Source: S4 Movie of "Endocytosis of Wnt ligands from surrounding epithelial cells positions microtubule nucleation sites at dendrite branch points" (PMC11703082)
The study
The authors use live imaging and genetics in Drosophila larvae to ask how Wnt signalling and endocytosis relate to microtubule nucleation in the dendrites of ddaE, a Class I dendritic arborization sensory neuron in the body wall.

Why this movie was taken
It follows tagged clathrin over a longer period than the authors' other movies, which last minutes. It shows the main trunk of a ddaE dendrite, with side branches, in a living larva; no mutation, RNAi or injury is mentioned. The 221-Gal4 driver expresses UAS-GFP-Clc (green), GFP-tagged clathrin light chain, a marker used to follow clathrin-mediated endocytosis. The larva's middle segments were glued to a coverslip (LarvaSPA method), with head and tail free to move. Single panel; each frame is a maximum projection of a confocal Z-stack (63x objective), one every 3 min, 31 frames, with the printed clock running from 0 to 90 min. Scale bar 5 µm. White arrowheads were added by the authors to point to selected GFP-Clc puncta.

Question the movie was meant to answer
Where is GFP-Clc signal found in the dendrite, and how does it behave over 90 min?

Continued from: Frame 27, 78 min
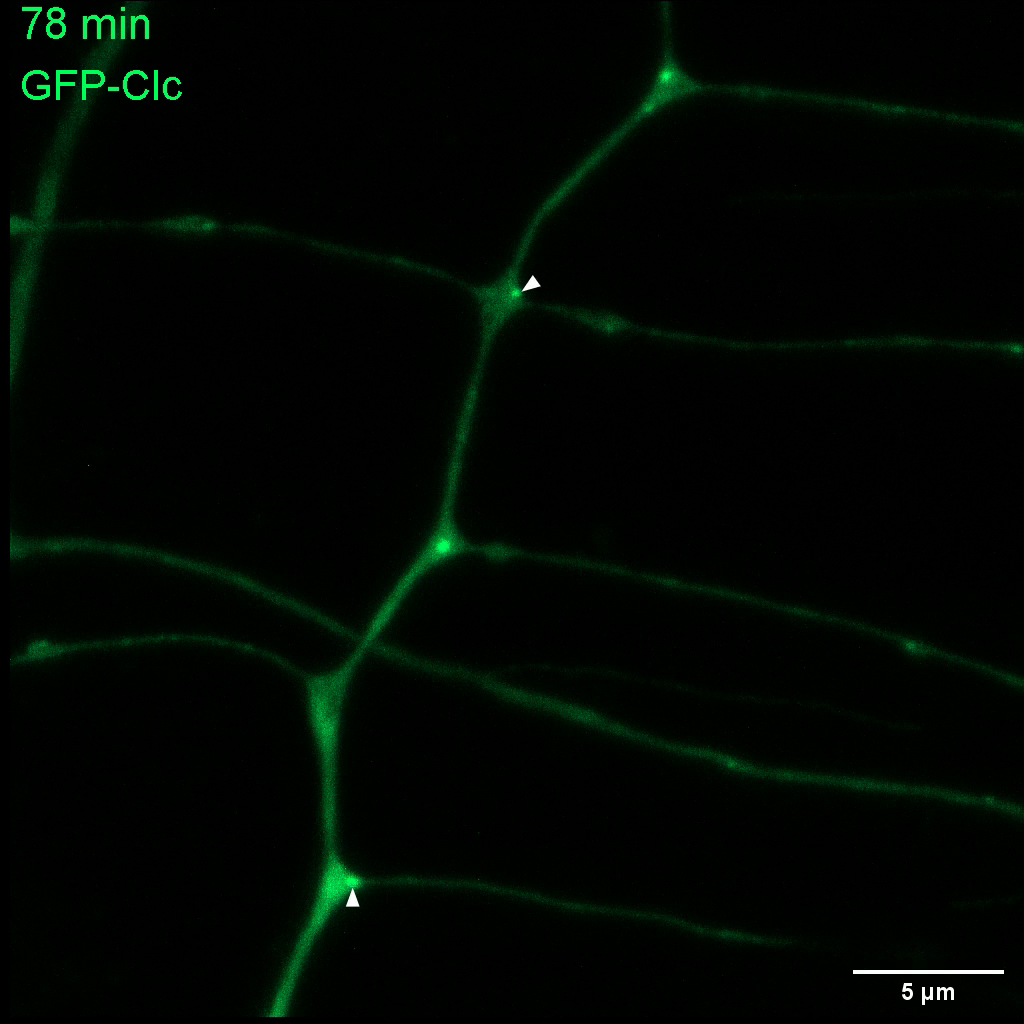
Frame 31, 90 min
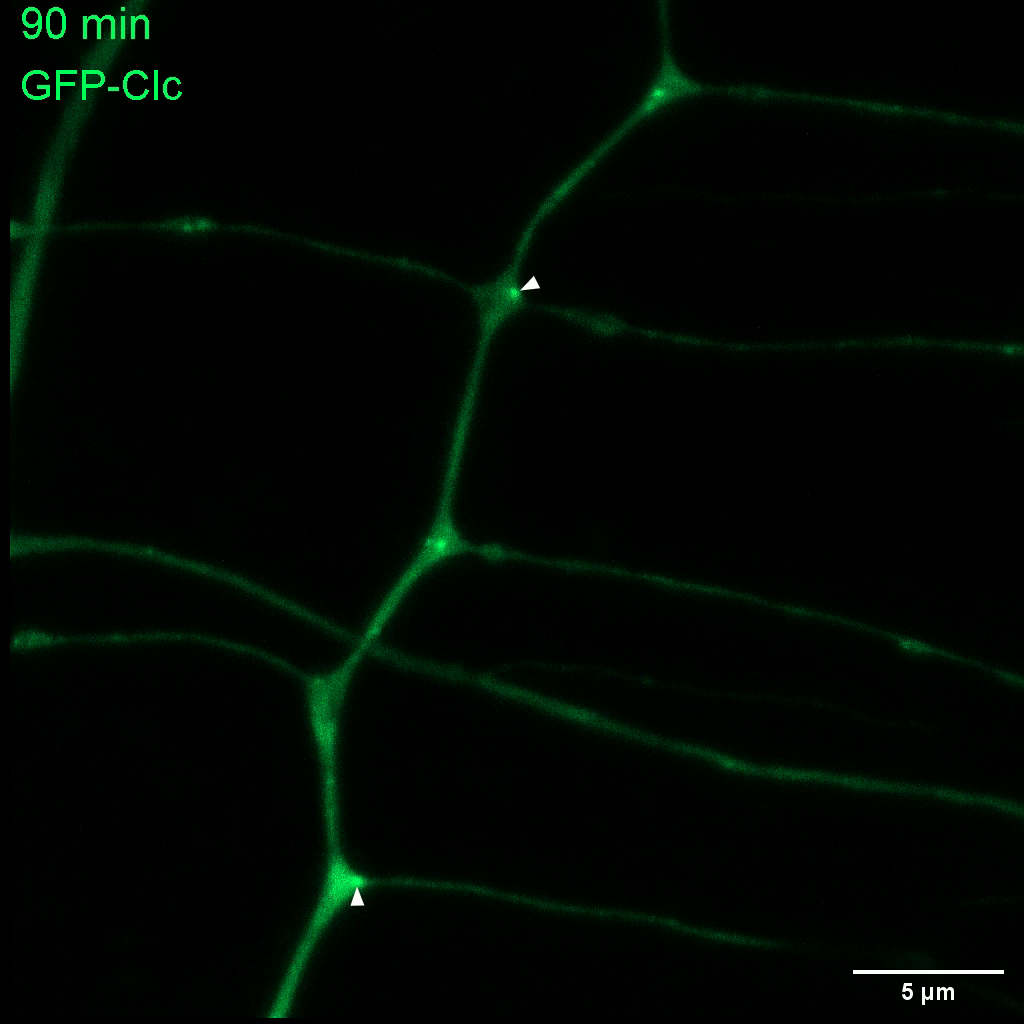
The ddaE neuron ends the 90 min with clathrin still concentrated at its established junctions, both arrowheaded ones included, even as their internal arrangement changes. At the uppermost junction, the bright spot stays near the far trunk exit at 81 min, but by 84 min the dominant spot lies about 0.7 µm away on the lower trunk side, next to the weaker trunk spot, and both remain there. Separate sites could alternate in recruiting clathrin, or a mobile structure could shuttle between them.

The middle junction gains a trunk-side patch at 81 min, is compact at 84, and at 87 shows a dimmer, spread signal with small spots toward the side branch. By 90 min one smaller bright spot dominates again, with weaker neighbours. This strengthens the case for a cluster of structures over a single fused one, though focus may contribute.

The spot on the crossing process persists to 90 min. The swelling beyond the upper arrowheaded junction has again lost its compact spot by 87, while the swelling on that junction's opposite side branch holds a bright one at 81 to 84. The diffuse pool at the lower arrowheaded junction is nearly twice as bright as at the start, so bleaching does not explain these losses, although a slow focus change might add to the rise. Clathrin therefore persists at preferred sites while its local organisation turns over; whether those sites actively internalise cargo remains untested here.

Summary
The ddaE neuron carries a diffuse GFP-Clc pool, probably mostly unassembled clathrin, and concentrates clathrin in puncta at several trunk branch points. Both arrowheaded sites, the uppermost junction and the middle junction are occupied at all 31 samples, while clathrin within them rearranges. At the middle junction, a punctum 1.4 µm inside the side branch at 0 min is replaced by a single brighter junction spot by 9 min. That spot grows to about twice its starting signal by 21 min, resolves into two at 54 and 63, and spreads at 87. At the lower arrowheaded junction, trunk-side spots stand out at 0–6, 12, 21, 30 and 60 min, at more than one distance from the punctum. The uppermost spot shifts toward the lower trunk by 66 min, lies at the opposite exit at 75–81 and is back on the lower side by 84. Elsewhere many accumulations come and go, though weak spots recur at one position at the dim junction and, mainly from 36 to 75 min, far out on the lowest branch. Clathrin probably cycles on and off plasma-membrane hotspots; an endosomal contribution is not excluded.

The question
GFP-Clc is found diffusely throughout the dendrite and in puncta, the brightest at or just inside branch points, with smaller ones along side branches. Over 90 min, the main junction sites persist while their brightness, position and number of resolvable parts vary. The movie answers the location and site-persistence question clearly for this dendrite. It answers the behaviour question only partly: sampling every 3 min cannot separate one stable structure from repeated pit formation, and focus may alter brightness. Other ddaE movies of this study help: stationary puncta overlap the adaptor AP-2, and a bleached punctum recovers most of its signal within about a minute, much less when dynamin is blocked. Lasting sites with rapidly exchanging clathrin fit best. Nothing in the present movie reports cargo uptake or microtubule nucleation.

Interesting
1. Junctions differ. The broad junction between the middle and lower arrowheaded ones holds only a weak spot, yet it recurs at the same side-branch base in most samples from 6 min onward. Junction size alone therefore does not explain enrichment; this junction may recruit less membrane adaptor. Confidence: high for the difference here, low for the cause. Test: image clathrin with AP-2 and endosome markers, scoring bright and dim junctions across many neurons.

2. Clathrin changes position within the uppermost junction, by about 0.5 to 0.6 µm at 75 min and 0.7 µm at 84. Alternating coated sites or a mobile structure could explain this; the persistence of a weaker trunk spot beside the new position shows that more than one site can be occupied. Confidence: moderate to high for the shift, low for the mechanism. Test: image every few seconds with AP-2 and Rab5, and photoconvert tagged clathrin.

3. Clathrin returns to a swelling beyond the upper arrowheaded junction: a spot is present at 27–36 min, gone by 48, back at 57–69 with a dip at 66, then weaker and gone by 87. This may be a reusable docking or assembly site. Confidence: moderate to low, given focus and sampling. Test: fast volumetric imaging with a membrane marker, with and without blocking dynamin.

